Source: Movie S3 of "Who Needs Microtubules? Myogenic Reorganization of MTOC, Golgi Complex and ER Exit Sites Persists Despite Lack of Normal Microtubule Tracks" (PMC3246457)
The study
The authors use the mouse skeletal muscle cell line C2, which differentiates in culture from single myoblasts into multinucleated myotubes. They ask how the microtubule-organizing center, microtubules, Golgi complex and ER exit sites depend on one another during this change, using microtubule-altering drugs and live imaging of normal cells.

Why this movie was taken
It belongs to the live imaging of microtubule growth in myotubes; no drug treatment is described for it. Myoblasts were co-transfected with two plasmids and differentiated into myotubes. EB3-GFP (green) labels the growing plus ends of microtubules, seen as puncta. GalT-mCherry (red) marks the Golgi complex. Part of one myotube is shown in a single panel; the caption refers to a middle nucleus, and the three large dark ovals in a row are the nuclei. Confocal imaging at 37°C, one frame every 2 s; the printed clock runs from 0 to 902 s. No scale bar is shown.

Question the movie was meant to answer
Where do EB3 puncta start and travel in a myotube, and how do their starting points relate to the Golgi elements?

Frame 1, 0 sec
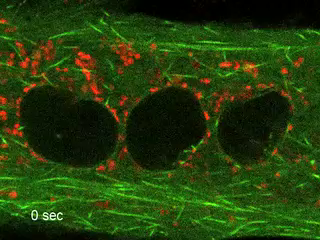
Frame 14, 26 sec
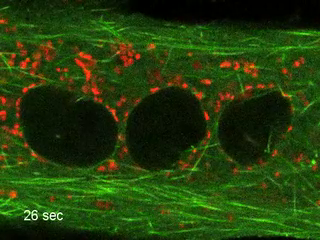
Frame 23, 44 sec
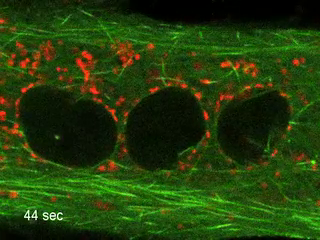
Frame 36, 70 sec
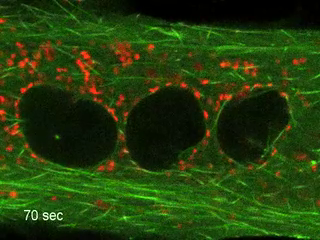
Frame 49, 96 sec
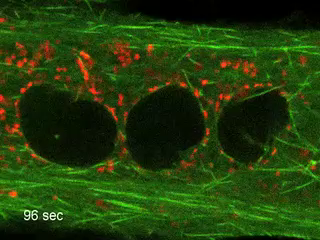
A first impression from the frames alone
A stationary EB3 spot outside the nuclei both receives and launches microtubules. Seen: a compact EB3 spot stays in place from 0 to 902 s while nearby comets last only seconds to tens of seconds. Plus ends reach it at about 74-96 and 134-144 s. Streaks lengthen away from it at about 150-190 and 596-630 s, with shorter ones around 308 and 864 s. Known: myotubes disperse centrosomal proteins to the nuclear envelope, and EB proteins can also concentrate at centrosomes. Inference: the spot may be a retained centrosome remnant or a compact organizer that both captures and nucleates microtubules. An aggregate lying on a microtubule track is still possible.

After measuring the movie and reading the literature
Lasting EB3 spot sends out few microtubules
In a cultured muscle cell, one bright dot of a microtubule-tip protein stays put for 15 minutes and two (perhaps three) growing microtubules appear to leave it, which fits the leftover-centrosome spots the source paper already describes, but it is no more active overall than random cytoplasm and could be an inert clump on a microtubule crossing.

Myotubes lose the single centrosome of myoblasts and move most microtubule-organising proteins to the nuclear envelope. The first reader noticed a fixed EB3-GFP spot beyond the third nucleus and suggested that it both captures and launches microtubules.

The main test goes against strong activity. Outward minus inward movement around this spot is no greater than at 150 control points, and its best time window is matched by 29% of them. The same measure picks out the myoblast centrosome in Movie S1. No marker, regrowth or ablation test can be done on this movie, and half of the spot's surroundings lie outside the frame.

The spot itself is real. It is present in 452 of 452 frames at about 2.5 times its surroundings, is the only such cytosolic object in the field, and moves only as the neighbouring nucleus drifts. It is also in Fig. 10B. It is a little under 1 um wide and touches a Golgi element.

Some microtubules do seem to leave it: two clear fronts at 590-612 s and one probable at 152-162 s. The streaks at 308 and 864 s begin about 2 um away. Neither of the two proposed arrivals is shown to end there; both lines run past.

Comparable spots occur in both other myotubes examined. The S2 spot has a modest outward excess (2.5-3.5% of controls match it) and S6 a suggestive one in only 25 frames. In S7, after nocodazole, a spot remains without microtubules but shows no outward excess and no burst, and fades, whereas the S5 myoblast centrosome bursts. An attenuated remnant or an inert EB3 aggregate would both do this.

The source paper already makes the central claim: 'some cytosolic spots repeatedly produce EB3 puncta', probably centrosomal remnants. It does not plot them or point out this one. Cytoplasmic pericentrin/PCM1/Akap450 seeds that regrow microtubules are known in C2C12 myotubes, as are remnant centrosomes in differentiating cells.

I favour a weakly active centrosomal remnant (about 48%) over an aggregate at a crossing (about 37%). Seen: a lasting spot and two or three departures. Untested: nucleation and identity. Capture is unsupported. Little is left as new: lasting EB3 on the body, and persistence of a comparable one in nocodazole in one cell.

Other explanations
1. Static EB3-GFP aggregate on a microtubule bundle or crossing, with comets running past; about 37%. For: no net outward movement, comets continue past, opposite-sided streaks at 564-582 s, constant high brightness, overexpressed probe, S7 spot inert after washout. Against: two fronts at 590-612 s diverge at different angles from the spot; entry from the unseen right side is not excluded.
2. Nucleation from the touching Golgi element; about 10%. For: GalT-mCherry element within ~6-7 px; muscle Golgi elements nucleate. Against: the fronts converge on the green spot; other Golgi elements here carry no lasting EB3 spot.
3. Microtubule bundle seen end-on, or autofluorescent body; about 5%. Against: unchanged for 900 s, mainly green, and a comparable spot remains in nocodazole in S7.
4. Codec or tracking artefact: rejected, the spot is in Fig. 10B.

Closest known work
PMC3246457 (source, opened in passages): nearest. Same cells and movie; cytosolic spots repeatedly emitting EB3 puncta, same interpretation. Left over: that EB3 stays concentrated at a fixed spot, and that a comparable spot persists in nocodazole.
PMC5640514 (opened, passages): C2C12 myotubes regrow microtubules from pericentrin-, PCM1- or Akap450-positive cytoplasmic seeds. Differs: regrowth with markers, no lasting steady-state EB3 spot in passages read.
PMC2676252 (opened, passages): remnant centrosomes retain pericentrin, gamma-tubulin, cdk5rap2 in differentiating C2C12 cells. Differs: fixed, early single cells.
PMC6759837 (opened, passages): static Golgi elements nucleate EB3-marked microtubules in muscle fibres. Differs: Golgi, adult fibres.
PMC7349303 (opened, passages): review of centrosome attenuation in striated muscle.
PMC1971230 (opened, passages): EB3 at plus ends in myoblasts and myotubes.
PMC4518901 (not opened, search extract): EB3 at centriolar satellites.

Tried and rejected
Net-flux test at the main spot: null over the movie and null after correcting the best window for multiple windows (29% of controls match it). Launches at 308 and 864 s: begin away from the spot. Capture at 74-96 and 134-144 s: lines run past. S7 spot as an active organiser: flux at 13th-73rd percentile, contrast mostly near 2 then 1.2-1.3 at the end, no burst; focus changes may contribute. S2 spot: 99-100th percentile only at the longest lags in the first run; corrected for six settings, 2.5-3.5% of controls match it. Centriole pair from the two-lobed shape: undecidable at 0.18 um pixels.

